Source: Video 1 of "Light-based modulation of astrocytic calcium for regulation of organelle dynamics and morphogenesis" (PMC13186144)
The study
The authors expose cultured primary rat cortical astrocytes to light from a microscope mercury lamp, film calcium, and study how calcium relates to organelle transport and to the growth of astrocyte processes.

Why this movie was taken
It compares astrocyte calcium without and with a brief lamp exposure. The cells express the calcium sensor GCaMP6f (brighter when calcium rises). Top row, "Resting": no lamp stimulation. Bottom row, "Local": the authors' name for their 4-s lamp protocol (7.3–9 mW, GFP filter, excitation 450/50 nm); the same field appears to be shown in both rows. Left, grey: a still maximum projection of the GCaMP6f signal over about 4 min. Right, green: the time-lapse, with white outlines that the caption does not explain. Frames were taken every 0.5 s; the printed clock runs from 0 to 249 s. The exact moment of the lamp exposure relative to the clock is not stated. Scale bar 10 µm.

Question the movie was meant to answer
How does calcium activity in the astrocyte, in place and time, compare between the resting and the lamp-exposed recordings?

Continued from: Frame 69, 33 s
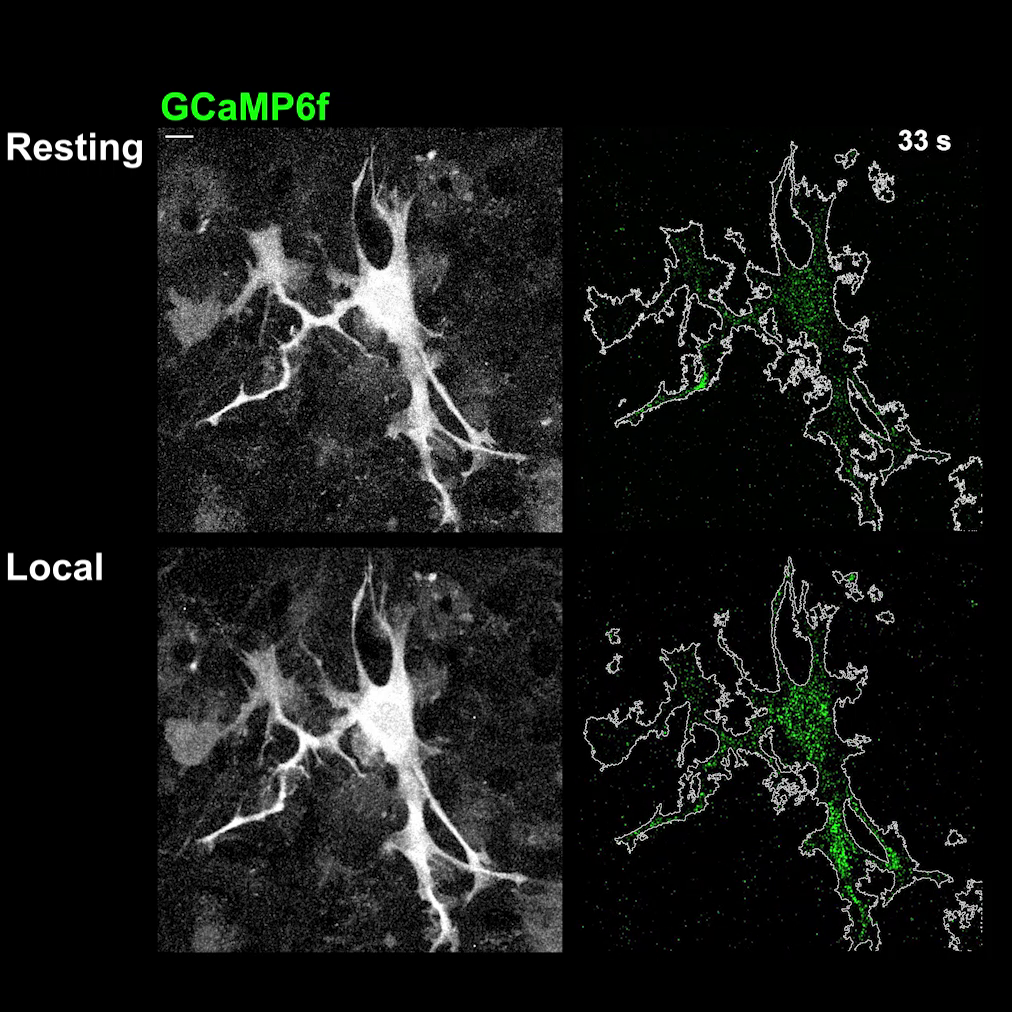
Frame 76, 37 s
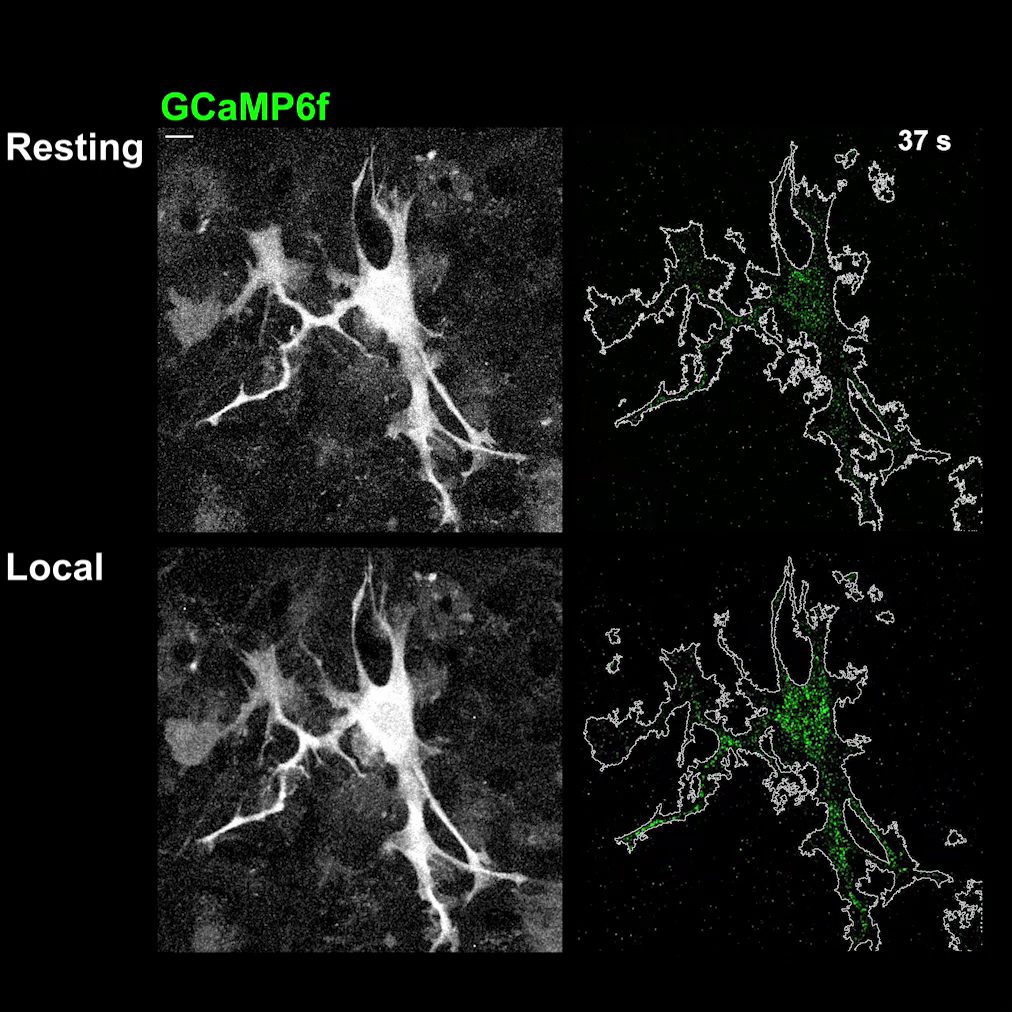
The lamp-exposed astrocyte is letting its lower processes recover while modest calcium activity returns to the side branch. In the neighbouring lower branch, the swelling that re-lit at 33 s peaks at about 34 s, with GCaMP6f raised into the adjoining shaft, and most of that signal is gone by 35 s. The middle of the main process, raised for about 6 s, returns to its usual level by 36 s, while the thin far end stays mildly raised through 37 s. Pumps and buffers now outpace release or entry in both branches; the long hold in the main process suggests lingering calcium supply, and its greater thickness could also slow clearance.

The side branch's far end brightens around 35 s and remains mildly raised at 37 s. The soma looks slightly brighter than at 33 s, but the change is close to frame-to-frame flicker, so recruitment is unproven.

The resting cell's bend event fades by about 35 s without igniting another process, so it again stays local and brief.

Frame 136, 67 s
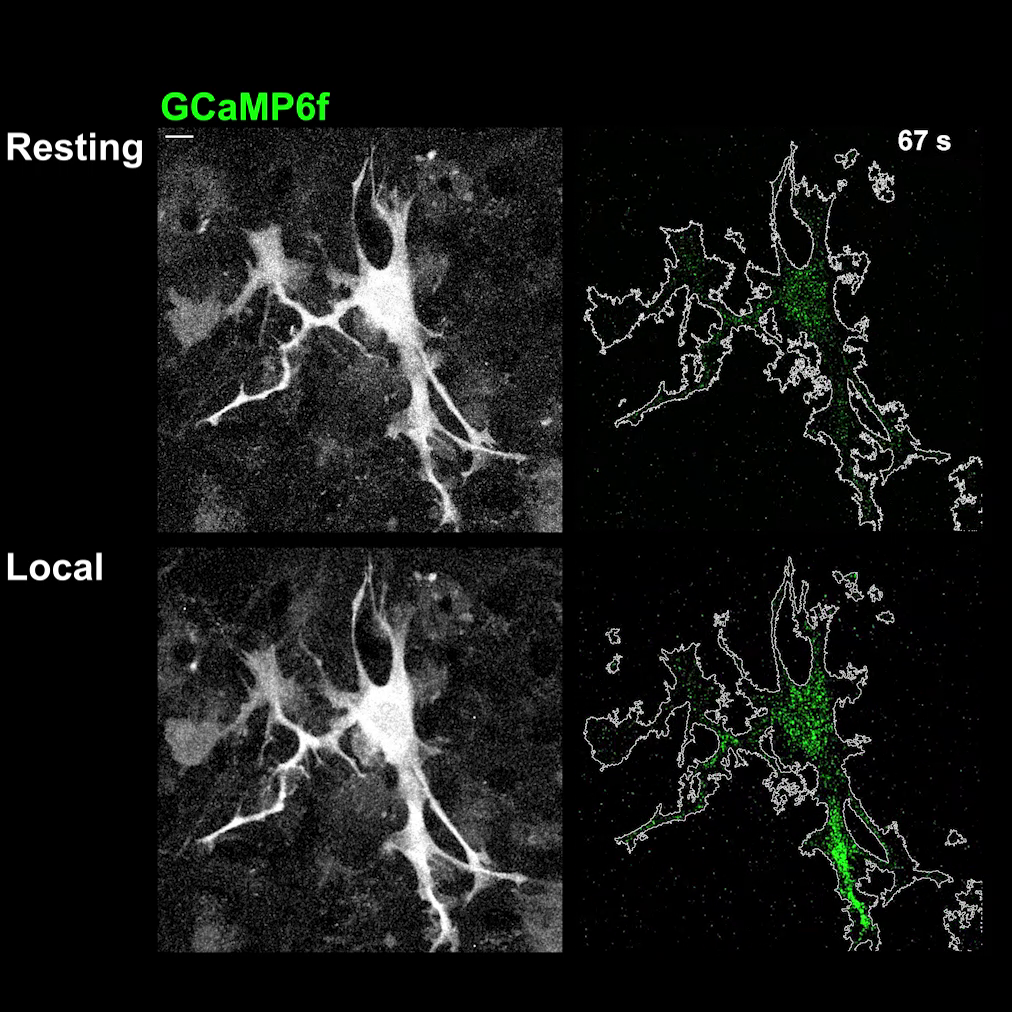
The lamp-exposed astrocyte keeps firing local events for another half minute, then produces a large paired event in its main lower process. The soma-facing shaft of the neighbouring branch fires at 38 s without the swelling; the side-branch bend, fine cross-branch and thin offshoot fire at 41–42 s. The swelling builds from 49 s and peaks at 52 s before the shaft follows. The outer side branch re-fires at 40, 52 and 60 s, with weaker rises between. GCaMP6f then lights the branch point at 62–64 s. The main process ignites at 63–64 s, drops to under half at its far end by 66 s, and surges again at 67 s over roughly 40 µm, more than the 30 µm seen at 12 s. Two peaks about 3.5 s apart suggest release sites that recover within seconds, with possible help from membrane entry. The part nearest the soma stays low and the soma does not surge, so the event remains compartmentalised.

The resting cell is also active in several branches at once: outer side branch (43 s), the side branch together with the far main process (50–52 s), the far main process with the lower swelling (56 s), the side-branch tip (57–59 s) and the swelling again (61 s). In the side branch at 50–52 s the signal moves inward toward the bend. Multi-branch activity therefore does not need the lamp; strength, duration and frequency separate the recordings better.

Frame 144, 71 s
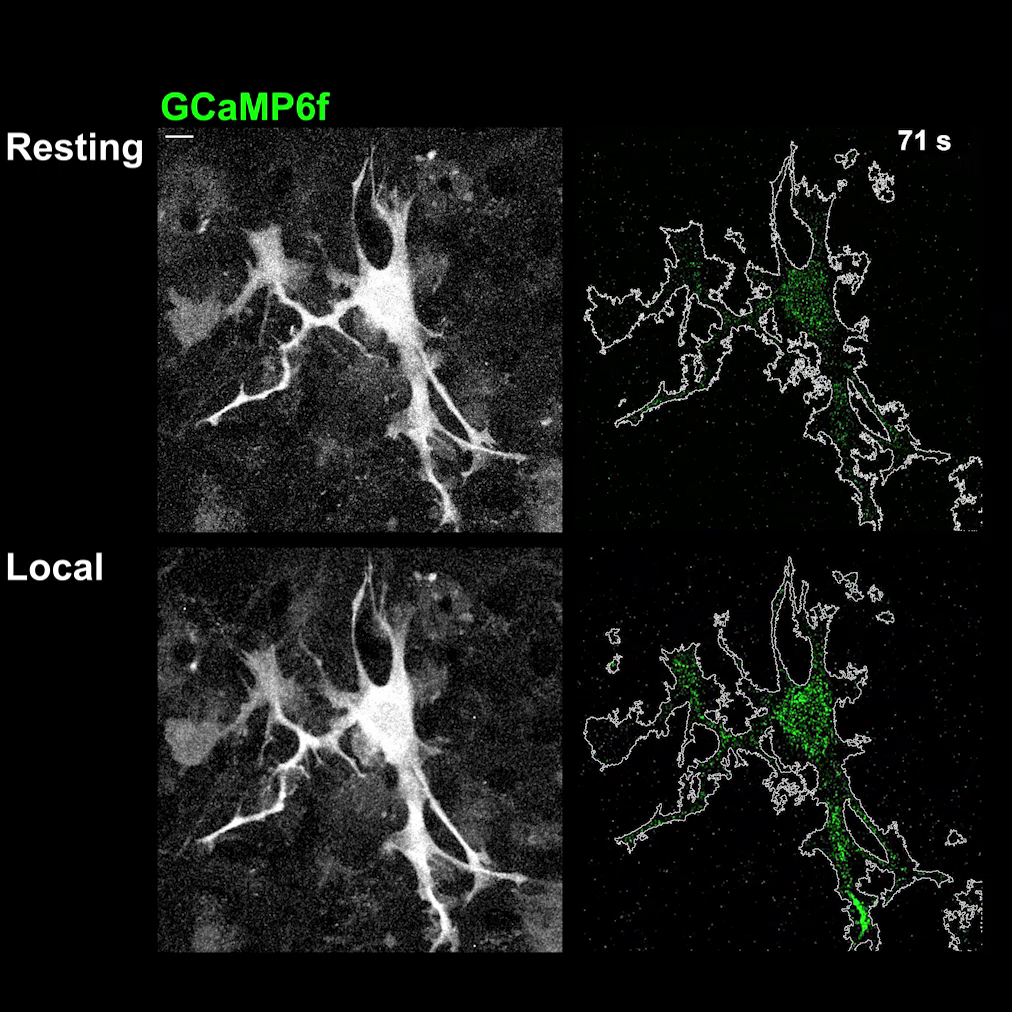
The lamp-exposed astrocyte is clearing the large event from its main lower process and already starting another at that process's far end. GCaMP6f falls along the middle between about 68 and 70 s, as pumps and buffers outpace calcium supply. The thin far end also dims, then brightens sharply by 71 s while the middle stays only modestly raised. This is its third peak in 7 s, each about 3.5 s after the last, at the place where the 12-s event began, so the far end probably acts as a recurrent initiation site. That regular interval suggests release sites recovering from inactivation on a fixed time scale, with stores not emptied or membrane entry refilling them.

Other branches act separately. A short stretch of the outer side branch flares at 68 s and largely fades within a second or so, while the outer edge of the broad process beyond the branch point rises at 71 s, as it did at 17 s. The soma shows no clear surge, so these events remain local.

The resting cell stays quiet apart from a faint lower-process signal at 71 s, too close to flicker to call an event.

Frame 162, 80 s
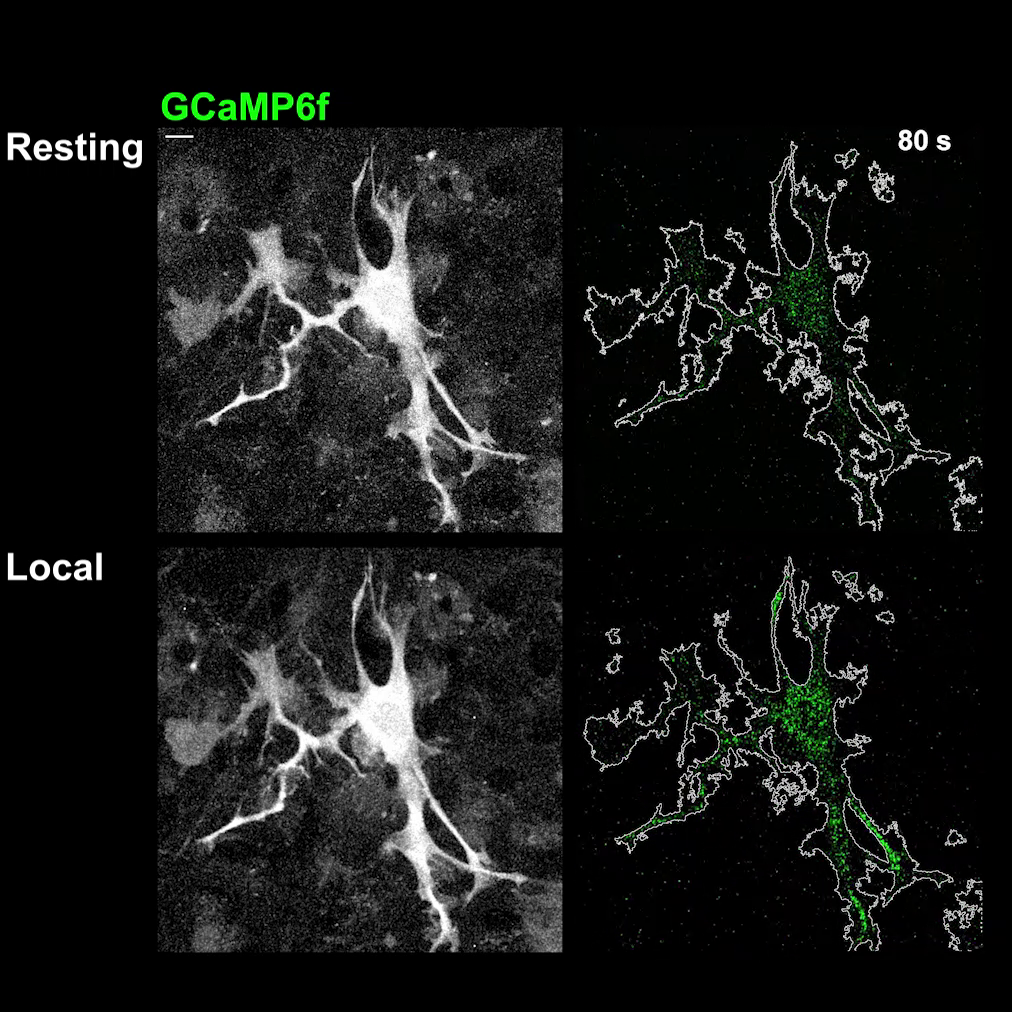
The lamp-exposed astrocyte keeps passing activity among its branches and fires its thin upper process again. GCaMP6f lights the same short stretch near that process's tip at 80 s as at 28 s, while the stretch toward the soma stays dark, so this is probably another local source that can recover and re-ignite.

The main process's far end loses most of its signal within about 1.5 s of the 71-s flare, as expected where much membrane serves little cytosol, then rises modestly at 74–75 s and clearly at 80 s. This supports a recurrent initiation site there. At 71–72 s the whole broad process lights down to near the branch point within about half a second, and then declines. The side branch fires from its outer stretch inward, reaching the bend by 75 s, at roughly 10 µm/s, and weakens by 77 s.

In the neighbouring lower branch, the swelling rises weakly at 77 s, but the shaft brightens first in earnest at 78 s and the swelling becomes strong only at 80 s. The direction here is thus mixed, unlike the clear inward wave of 13–15 s, and fits a branch that can fire from either end. The soma does not surge, and the resting cell stays quiet.

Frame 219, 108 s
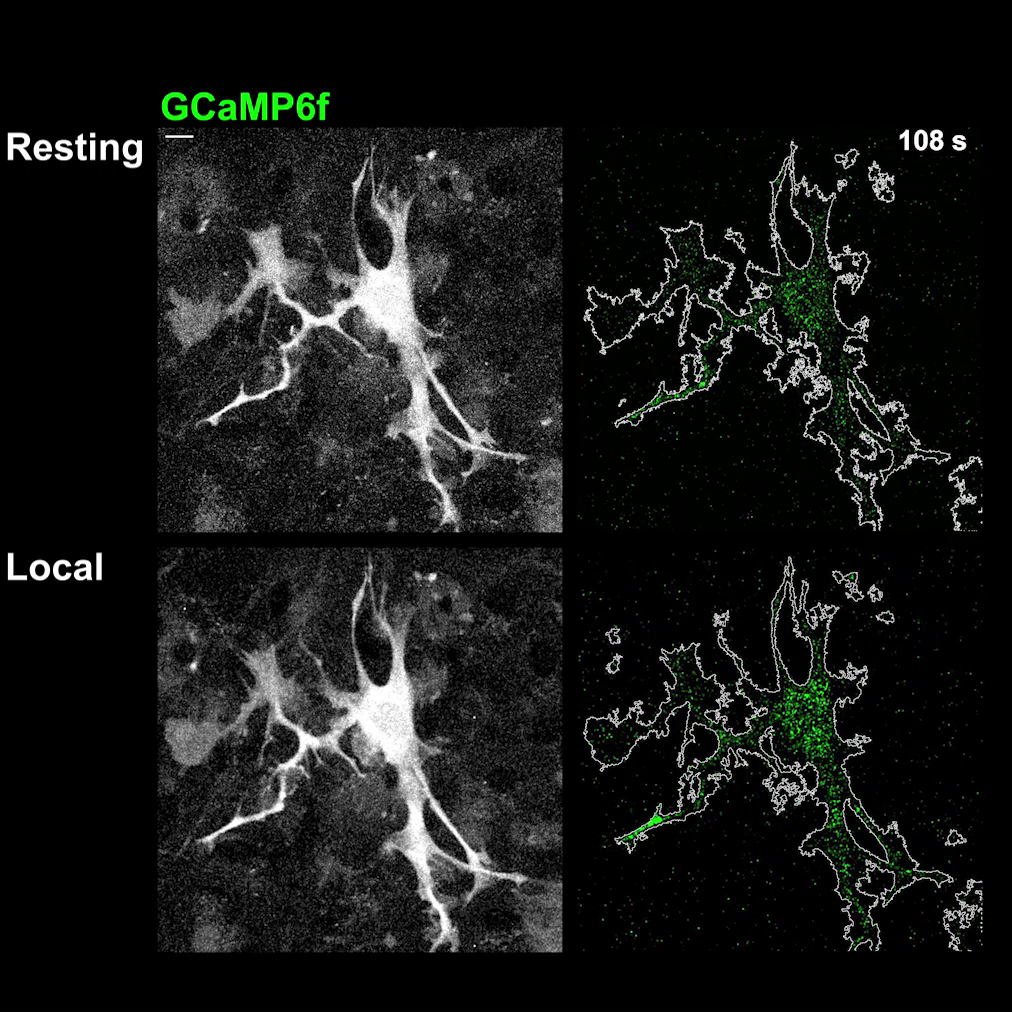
The lamp-exposed astrocyte stops firing its lower processes but keeps its side branch and thin offshoot going. GCaMP6f flares at the side-branch bend at 81–82 s and in the outer stretch at 86, 92, 100 and 108 s; by 108 s the outer 15 µm or so is bright while the bend stays dim. The last intervals are close to 8 s, a pace that probably reflects how fast release sites recover or stores refill, rather than an outside trigger. The offshoot beyond the lower swelling fires strongly at 95 s and again at 105 s, each time for a second or two. The main process and the swelling show no strong event after 82 s. The soma keeps its steady signal, so that level does not depend on ongoing branch events; it fits a raised baseline, though imaging differences could contribute.

The resting cell, quiet since 61 s, fires the same outer stretch at 99 and 102 s, the fine cross-branch briefly at 104 s, and the bend with the outer stretch at 108 s. The outer stretch is therefore probably intrinsically excitable. Over the last ten seconds the two recordings differ much less than they did in the first minute.

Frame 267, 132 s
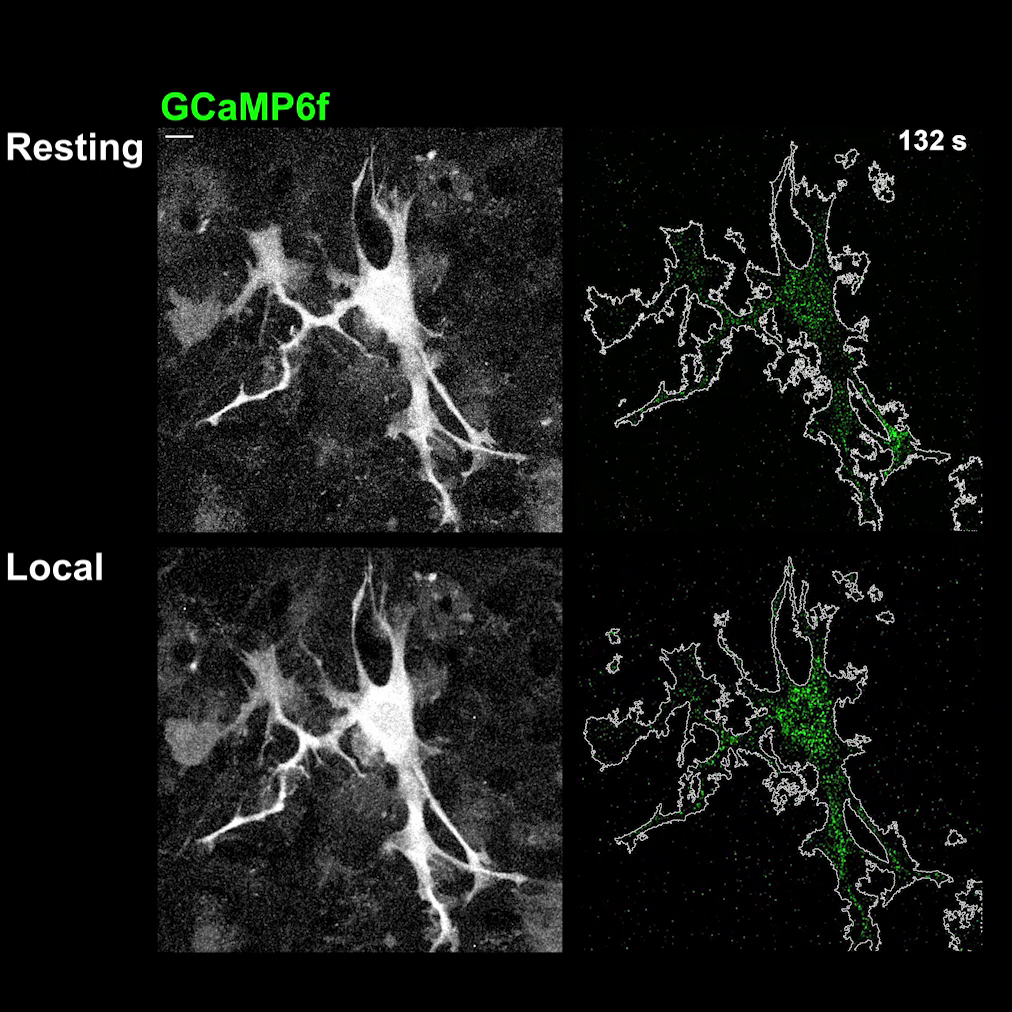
The resting astrocyte now fires two sites within a few seconds: its outer side branch at 129 s and the swelling of its neighbouring lower branch at 132 s. GCaMP6f in the swelling jumps within half a second and covers roughly 12–15 µm with the adjoining shaft, so calcium probably comes from local release, with possible membrane entry. This swelling also fired at 56 and 61 s, and repeatedly in the lamp-exposed cell. Like the side branch, it is therefore probably an intrinsic site that the lamp might make more active but need not create.

The lamp-exposed cell is comparatively calm. Its outer side branch fades by 110 s and, after firing every several seconds, does not fire again through 132 s; the level between events there has fallen to less than half of that in the first minute. Spent IP3 or stores, or a fading drive, could explain this; bleaching or focus alone is less likely because the soma stays near its earlier level. The bend flares for about 1.5 s at 125 s, the broad process brightens weakly at 117 and 129 s, and the main lower process holds its usual level. At 132 s the only clear event is in the resting cell, so the contrast varies over time.

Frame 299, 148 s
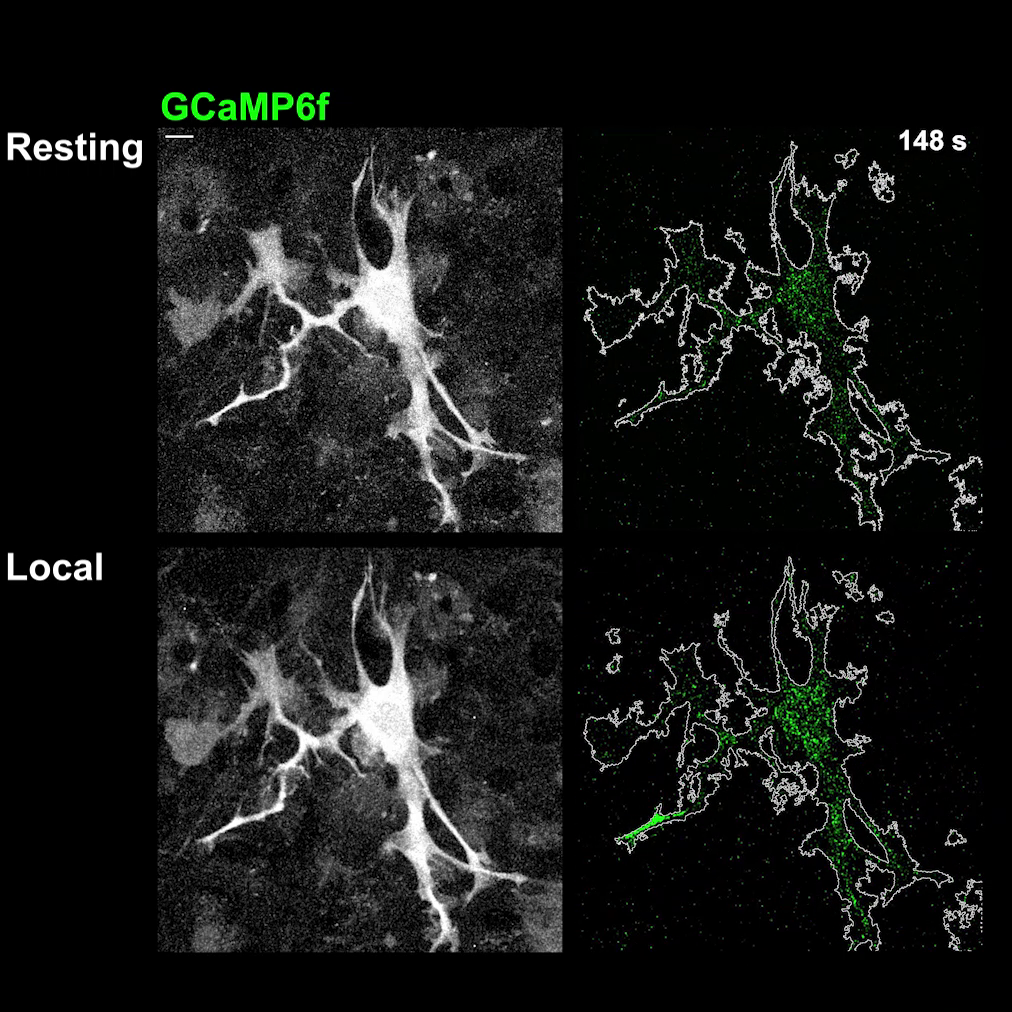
The lamp-exposed astrocyte ends its calm spell with two strong, separate branch events. The swelling of its neighbouring lower branch jumps from its usual level to its peak within half a second at 142 s, over roughly 10 µm, and is back near baseline by 146 s, so pumps and buffers clear it without a visible wave up the shaft. The outer side branch then shows a modest rise at 145–146 s and jumps at 148 s, most strongly over about 18 µm, while the bend stays dim. A small rise followed by a steep one fits calcium building until IP3 receptors release regeneratively, though a burst of membrane entry could look similar. This same stretch last fired at 108 s; it had been re-firing every several seconds before that, so the 40-s pause reflects weaker drive or slower priming rather than the minimum time it needs to recover.

The main lower process and the soma stay at their usual levels. The resting cell clears its swelling event by 135 s and then shows no clear event, so the contrast again favours the lamp-exposed recording, at sites both recordings share.

